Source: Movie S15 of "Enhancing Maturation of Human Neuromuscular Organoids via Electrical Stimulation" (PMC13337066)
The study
The authors grow neuromuscular organoids (NMOs), which contain spinal cord neurons and skeletal muscle, from human induced pluripotent stem cells. Some are trained with electrical pulses (30 min every other day, from day 30 to day 60); others are never paced. The study tests what this training does to the organoids.

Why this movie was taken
It shows a non-paced control NMO at day 75, the age at which trained organoids were examined two weeks after pacing ended. No pulses or drugs are given during the recording. The line is probably WTC-11 with GFP-tagged titin, but the caption does not say. The view is greyscale transmitted light, with no fluorescent colour shown: the organoid is the dark mass at right, empty background is at left. The methods describe filming at an outer edge where neural and muscle regions intercalate, in very little medium to limit drift, for 10 min at about 0.096 s per frame; the playback speed of this file and whether it is an excerpt are not stated. Single panel; scale bar 50 µm.

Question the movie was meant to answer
Without stimulation, does the border of a day 75 control organoid move, and if so how far, how often and in what pattern?

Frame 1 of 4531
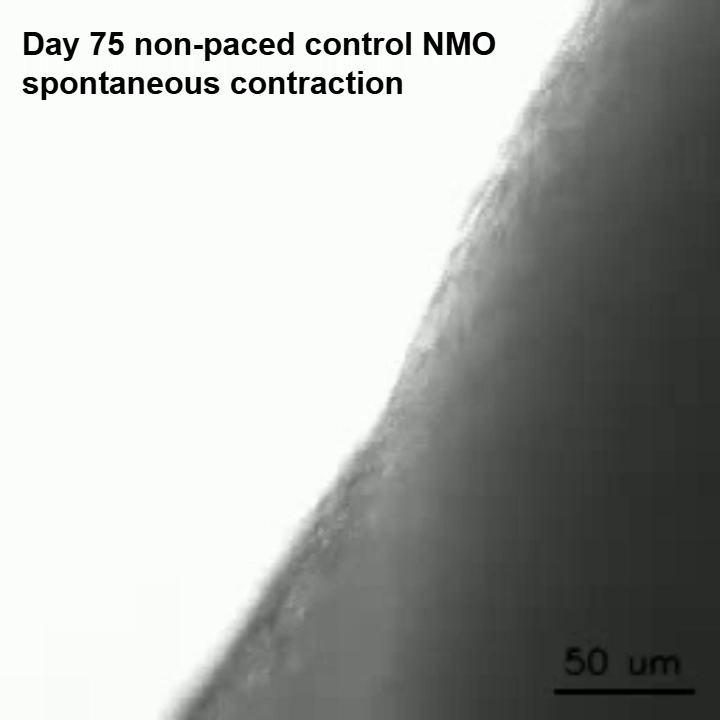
This organoid pairs human spinal cord neurons with skeletal muscle grown from the same stem cells. When the circuit works, motor neurons fire and release acetylcholine at neuromuscular junctions, which depolarises the muscle fibres. Calcium then leaves the sarcoplasmic reticulum and myosin pulls on actin, while titin keeps the sarcomeres aligned and springs them back. Because the fibres are anchored in the surrounding tissue, their shortening should tug the organoid's border, and relaxation should let it return. With no pulses or drugs, any twitch must start within the tissue, either from spontaneous motor neuron firing or from immature fibres that excite themselves; border movement alone cannot separate these. This organoid was never paced, so it gives the baseline against which training is judged.

For now the tissue offers only a resting reference, since one frame cannot show whether the muscle is contracting or relaxed. The thick core blocks the light, leaving detail only in the thin rim. There, fine strands run along the upper border, possibly myotubes or neurites, while the lower rim looks more granular. The border is continuous, with a shallow bend between these stretches and no frayed or shedding cells. Neither cell identity nor titin can be read without a fluorescent marker.

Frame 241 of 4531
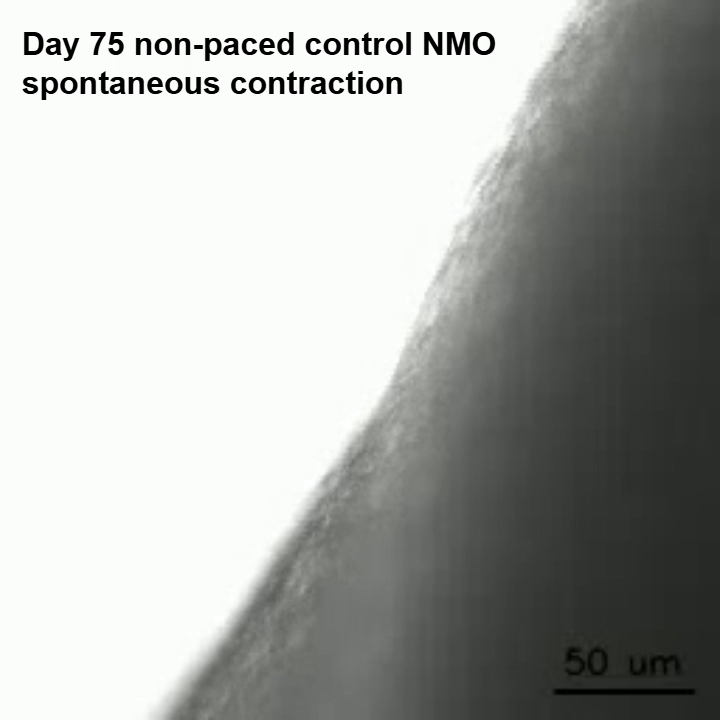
The organoid's rim creeps rather than twitches over this interval. The bend and the strands on either side of it slide roughly 8 µm along the line of the border, and below the upper rim the tissue also moves 3–4 µm outward. If every frame was kept, that is about 0.3 µm per second. The rim moves gradually and largely as one piece, keeping its spacing, without a pull-and-return to the starting position.

A local group of fibres shortening should distort the rim next to it and then let it spring back, so this motion more likely reflects the whole organoid settling or drifting in its shallow medium. Slow sustained tension from muscle deeper in the dark core could also drag the rim bodily, and the border cannot rule that out. The fine texture changes as well, probably because the tissue shifted in focus.

The creep shows no jump even between moments less than a second apart, so a pull lasting a second or more would have shown. Twitches well under a second could still be missed, so the muscle is not proven silent.

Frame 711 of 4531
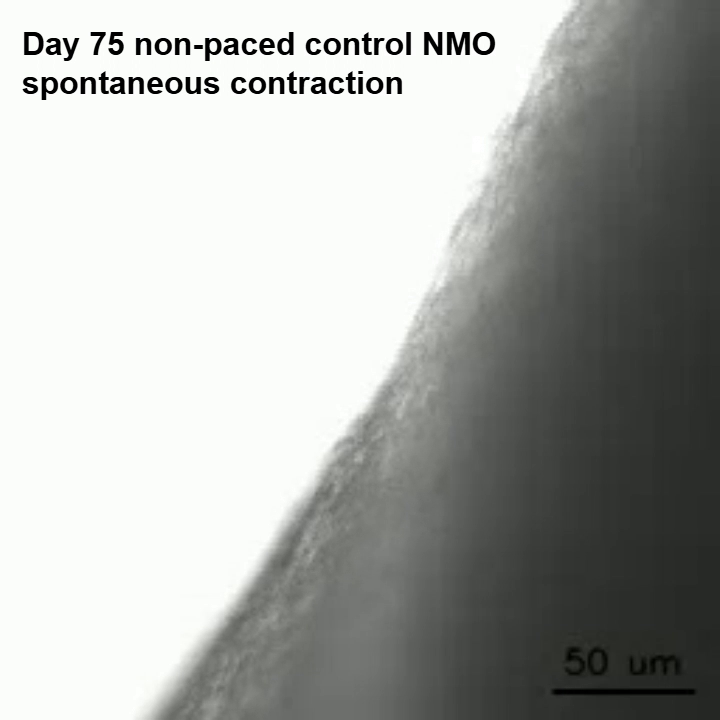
The muscle still gives no sign of a twitch; the organoid goes on sliding along its own border. The knob at the bend, the bright patch below it and the upper step all advance about 11–13 µm in the same direction and about 3 µm outward. This builds gradually, without an inward pull and recoil. The upper outline looks almost fixed only because the tissue slides along it, while the rim below the bend ends a few micrometres further out, making the bend shallower and the shoulder bumpier.

The landmarks keep nearly the same spacing, so the tissue is being carried as a body. The organoid is probably also rolling slightly as it settles, which would present a different part of its curved surface as the border and would fit the sharper granular texture in the lower rim. Deeper fibres slowly changing tone would more likely stretch or compress the rim, and nothing here shows that.

If every recorded frame was kept, this interval lasts about 45 s at nearly 0.3 µm per second. Slow creep should be separated from contraction when measuring this baseline.

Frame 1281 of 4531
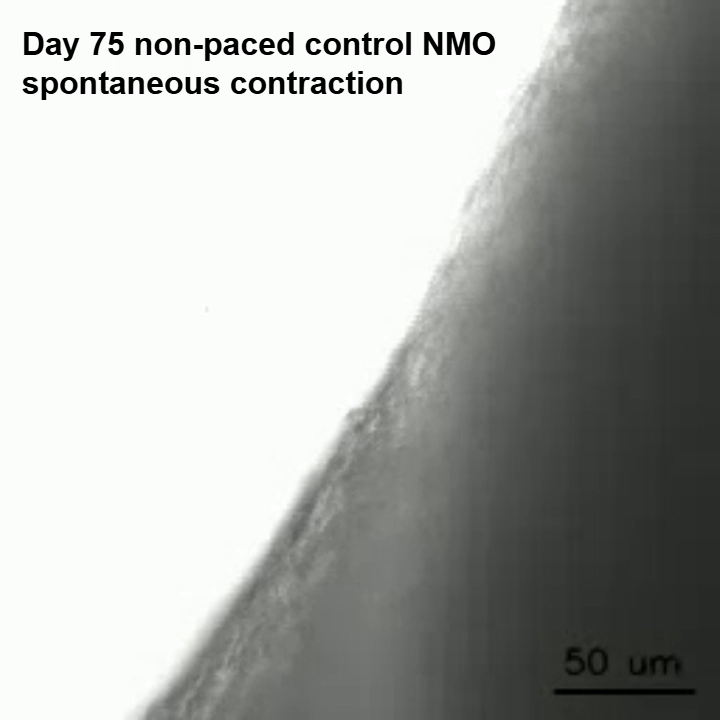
The organoid's rim keeps sliding along its own border, roughly 11–13 µm over this interval, still with no visible twitch. The small knob at the bend, the bright patch below it and strands on the upper border all advance by similar amounts in the same direction, while the outline moves outward only about 2 µm. The slide progresses without reversal and slows only gently, to about 0.2 µm per second if every frame was kept.

That shared, one-way movement suggests the organoid is being carried or slowly rolling as a body; fibres shortening locally would instead change the spacing between these landmarks and then let it recover. The knob, probably a few surface cells, also stands out more sharply, which fits a slight turn or focus change. Deep muscle slowly changing tone remains possible, but the coherence and smooth slowing make it less likely. Twitches lasting under a second could still be missed, so the muscle's spontaneous activity remains unresolved.

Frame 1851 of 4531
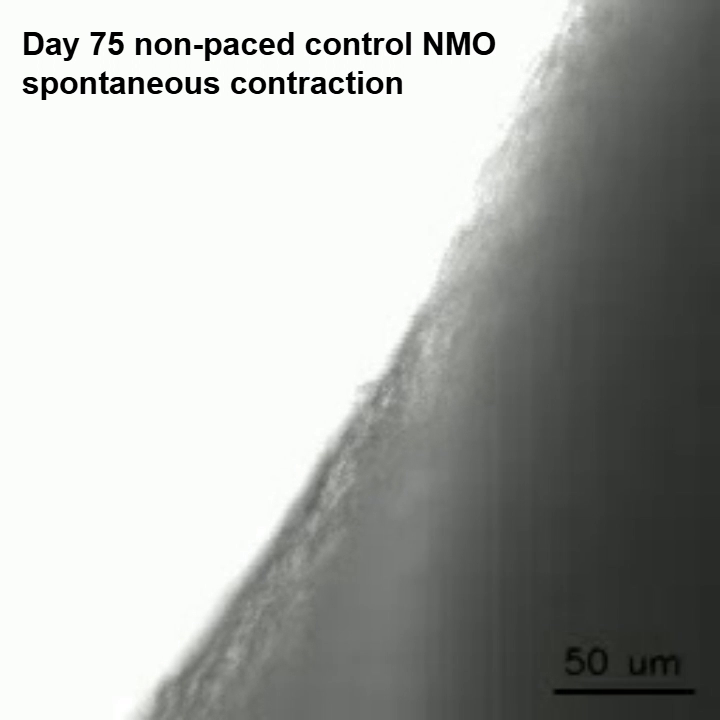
The organoid keeps sliding along its own border, roughly another 10 µm, without a clear twitch. The knob, the strands beside it and the step on the upper rim all advance together, without bunching or recoil. The travel is spread through the interval, about 6 µm in the first half and just under 5 µm in the second.

This gentle slowing fits a soft, heavy body settling or rolling against a little medium. Fibres shortening and relaxing would instead draw the landmarks together and release them. The knob also stands prouder of the border and the upper step is sharper, which supports a slight roll bringing new surface into profile, although a focus change could contribute.

Early in the interval the whole rim flickers inward by only about 0.3–0.5 µm for under two seconds. That could be a very weak contraction or a small disturbance, and it is too slight to tell which. The one-way displacement should not be counted as contraction, and twitches shorter than a second could still be missed.

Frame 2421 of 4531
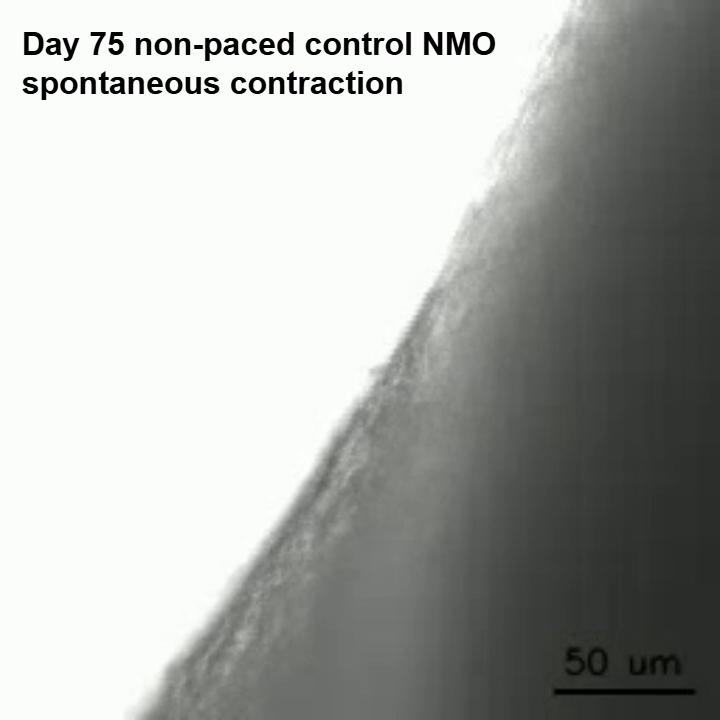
The organoid keeps gliding along its own border, now by about 8 µm, and the muscle in the rim shows no twitch. The knob, the bright patch below it and the upper step travel the same way by similar amounts, so the spacing between them barely changes. The outline holds almost the same line, which means little net force is pulling the border in or out.

The movement eases only modestly in the second half and continues the slow decline in speed seen since the start. Continuous settling or slow rolling of the whole body fits this smooth slowing, and the knob's slimmer profile could reflect a small turn or focus change. A slow rise in deep muscle tone would probably stretch or compress the rim somewhere, and little such strain is evident.

If every recorded frame was kept, this glide averages roughly 0.15 µm per second, far slower than a typical skeletal twitch. Twitches well under a second could still be missed, but any that occurred left no lasting local distortion.

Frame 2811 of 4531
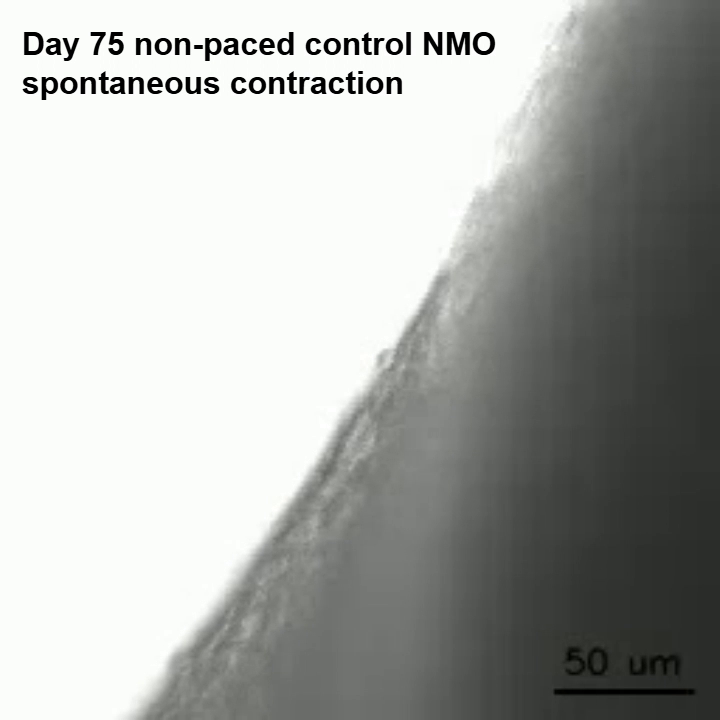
The organoid goes on gliding slowly along its own border, and the muscle in the rim again shows no twitch. The knob, the bright patch below it and the upper step all advance about 5–7 µm in the same direction without turning back. Their spacing and the outline hardly change, so the tissue shows no sign of local fibre shortening.

If every recorded frame was kept, the rate is close to the last interval's, roughly 0.15 µm per second. That persistence favours passive settling or rolling over muscle tone, since a sustained contraction would probably plateau or strain the rim.

The knob changes from a thin flap to a rounded, outlined bead partway through. This is probably the same small cell or cell cluster turning into profile or into focus, not a cell newly swelling or detaching. Isolated brief twitches remain possible, but no lasting deformation has built up here.

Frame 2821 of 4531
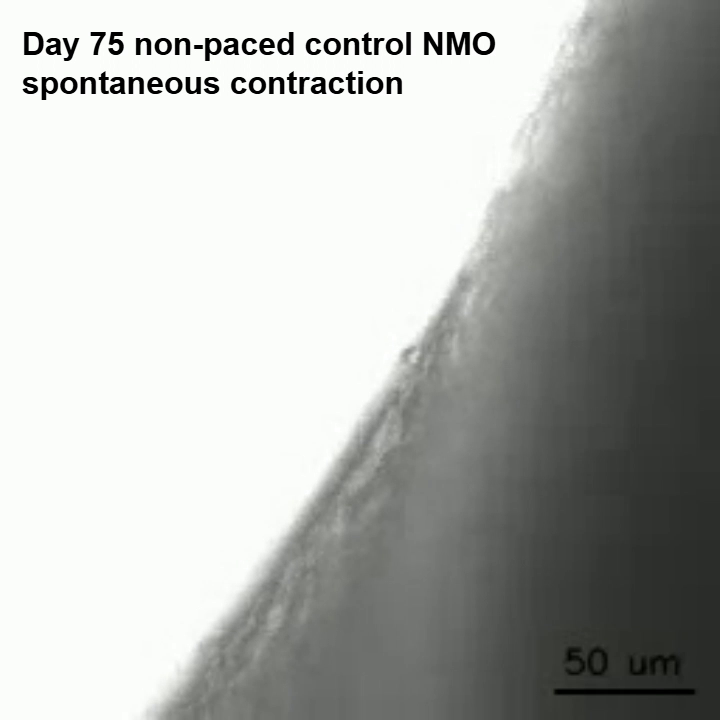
The organoid makes its first fast movement, a candidate spontaneous contraction. The rim shifts about 9 µm, partly inward toward the core and partly along the border in the direction of the earlier drift. The knob completes this shift within two frames, about 0.2 s if every frame was kept, then stays displaced for the remaining eight. That is hundreds of times faster than the glide, so settling alone is an unlikely cause.

The onset fits muscle activation, in which calcium release lets myosin pull within a few hundred milliseconds. The knob and upper step move almost together, so any shortening fibres probably lie deeper and pull the rim as a unit. The hold could reflect repeated firing that sustains force, or slow relaxation in immature fibres. The sharper patch below the knob suggests a slight turn or focus change.

A sudden slip, a jolt or missing frames could look the same. Recoil would favour contraction, but none is visible yet.

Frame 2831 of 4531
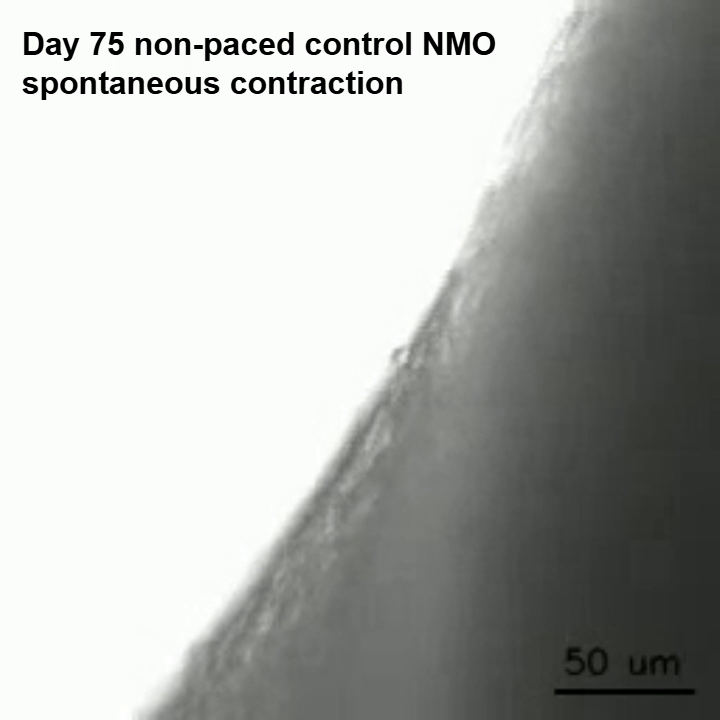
The muscle now appears to relax, giving the recoil the previous event lacked. The rim first moves a little further inward, with the knob drawn about 2 µm toward the core, then swings outward about 6 µm within six frames (roughly 0.6 s if every frame was kept). From the first fast shift to this return takes under two seconds.

Relaxation probably begins as calcium is pumped back into the sarcoplasmic reticulum and crossbridges detach, letting the stretched tissue, and titin within the fibres, pull the rim out. The extra inward step is greatest at the knob and just below it, about 2–3 µm, and falls to about 1 µm at the lowest rim. The pull therefore seems uneven, as expected if active fibres lie nearer the knob. The sustained hold would fit a brief burst of activation better than one twitch.

A return weakens the slip and missing-frame explanations, although a rocking jolt could still mimic it. Whether motor neurons triggered it remains unknown.

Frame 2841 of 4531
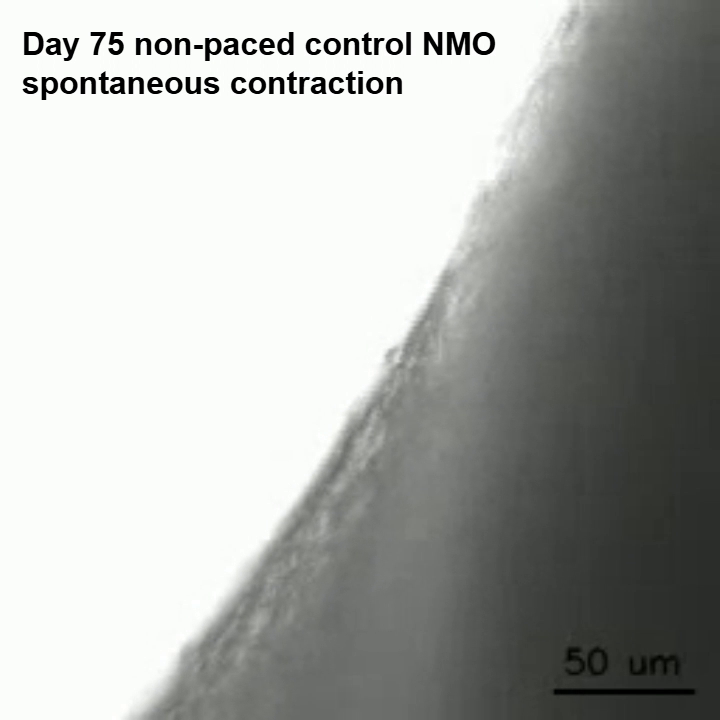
The muscle appears to go on relaxing, letting the organoid's rim ease outward by about another 2–3 µm. The knob, the bright patch, the upper step and the lower rim all shift by similar amounts, leaving the knob about 2 µm inside its line before the pull.

With the earlier 6 µm, this restores most of the inward displacement. The recoil slows smoothly: the displacement left after this step is about half of what remained less than a second before, if every frame was kept. Such a decay is what soft viscous tissue would do once crossbridges have let go, although muscle fibres dropping out one after another could give the same curve and the border cannot distinguish these. The even movement favours stretched tissue carrying the rim back as one piece.

No new inward pull appears in this interval. A jolted body settling back remains possible.

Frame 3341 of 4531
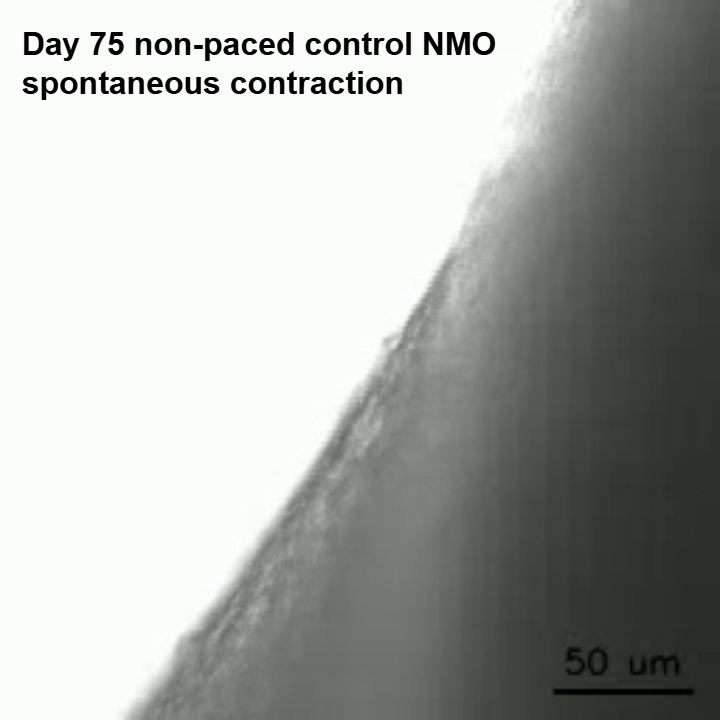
The muscle contracts a second time about 5 s after the first pull, if every frame was kept. Just as the first recoil is fading, the knob jumps about 4 µm, partly inward toward the core and partly along the border, and is back in place within about 1.5 s. The inward pull is about 3 µm at the knob and upper step and roughly half that at the lowest rim, so the active fibres probably lie nearest the knob, as in the first episode. Coming so soon, it could be a second burst from the same motor neurons, or fibres re-exciting themselves as they relax; the border cannot separate these.

The organoid then goes back to slow creep for the remaining 45 s. Over the whole interval the knob ends about 5 µm away, partly outward and partly along the border in the old glide direction. The outward part comes mostly early, which fits viscous recovery after the two pulls, and the later slide runs at about 0.12 µm per second, close to the rate before them.

The upper rim looks more blurred, so slight rolling or a focus change probably contributes. No further pull of a second or more appears, so activity here is a close pair followed by a long rest.

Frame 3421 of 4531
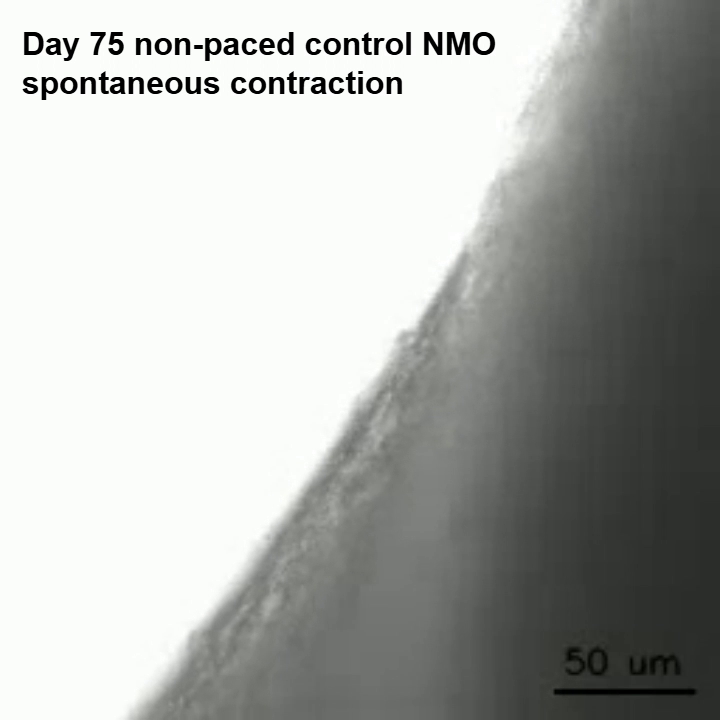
The muscle probably starts a third spontaneous contraction at the end of this interval. The rim only creeps until the last few frames, when the knob shifts about 5 µm, partly inward toward the core and partly along the border, within about 0.4 s if every frame was kept. The slow glide before it was too weak to account for this jump.

The direction repeats the earlier pulls, and the lower rim again moves inward less, little more than half as far as the knob. That similarity suggests the same deeper group of fibres is being recruited, by a motor neuron burst or by their own excitability. Fine texture near the knob and upper step changes too, so the pull probably turns the surface slightly.

This onset comes roughly 53 s after the second pull, whereas the second followed the first by only about 5 s. Activity therefore recurs, but at very unequal gaps. The shift may still be growing, and without recoil yet, a jolt remains possible.

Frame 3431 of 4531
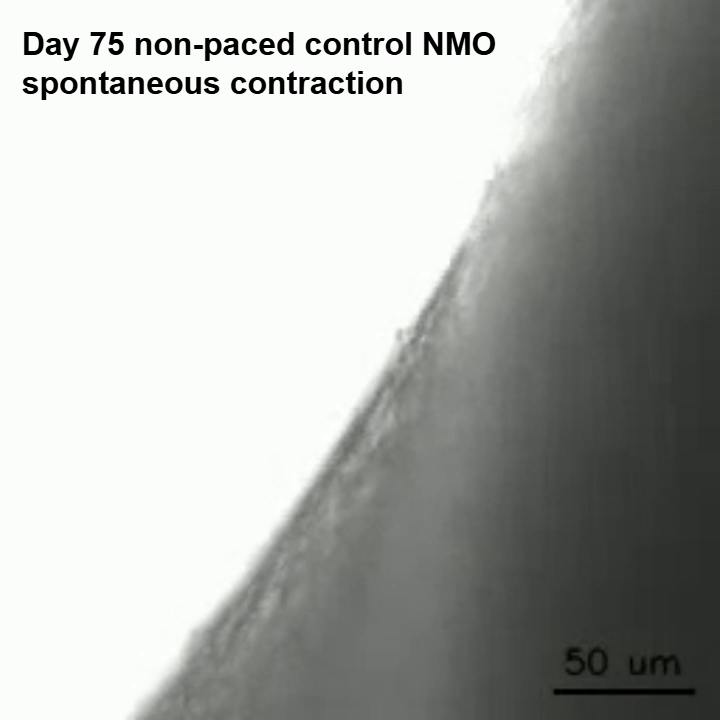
The muscle probably keeps pulling in this third episode, but the force now bends the rim instead of moving it as one piece. The stretch just below the knob is drawn further toward the core, ending about 3.5 µm inside its resting line with its shallow bulge flattened, and the lowest rim creeps in by less. Meanwhile the knob moves only about 1 µm and the upper step already eases about 1.5 µm back outward.

Such uneven strain within about a second (if every frame was kept) is what local shortening would produce, and a simple jolt of the whole body would not. The upper part of the rim seems to let go while the part below the knob is still being drawn in, as if neighbouring fibre groups were active slightly out of step. Tissue displaced by the lower pull could also push the upper step outward.

A quick roll remains possible, since it could take the bulge out of profile and would fit the straighter strands below the knob. The drawn-in stretch has not recoiled, so the episode does not yet look finished.

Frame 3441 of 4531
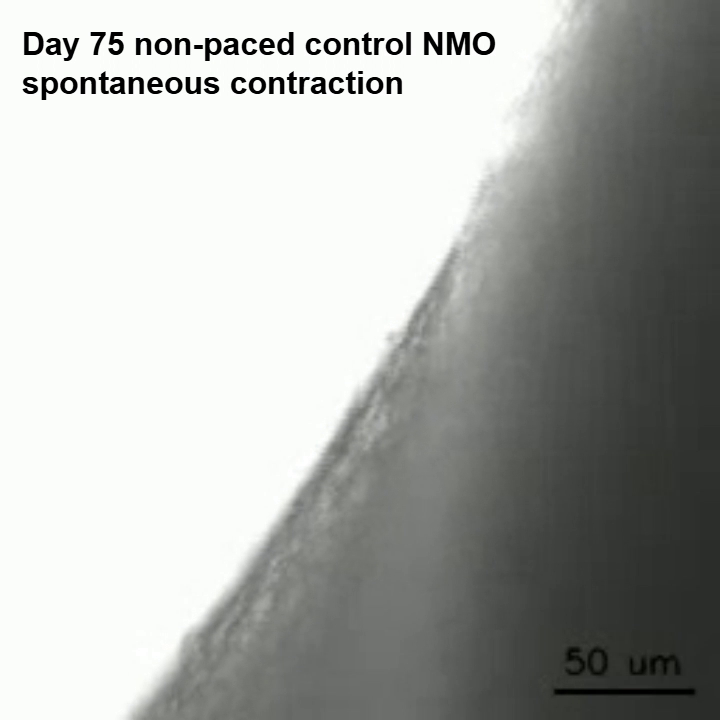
The muscle probably relaxes from its third contraction, supplying the recoil that was missing. The drawn-in stretch below the knob springs outward about 3 µm and regains a slight bulge. The knob moves 3–4 µm, partly outward and partly along the border toward the lower rim. Most of this is complete within seven frames, under 0.7 s if every frame was kept. The upper step also swings outward about 2 µm, and the lowest rim moves slightly less than the stretch above it.

As calcium is cleared and crossbridges detach, stored elastic strain in the fibres and surrounding tissue probably pushes the rim back. The stretch that was pulled in regains its shape, which supports local shortening over a simple slip, though a rocking roll could still take the bulge out of profile and bring it back.

The pattern resembles the first episode: a fast inward pull, a hold of about a second, then quick release. The border ends within about 1 µm of its resting line, so little inward displacement is left to recover.

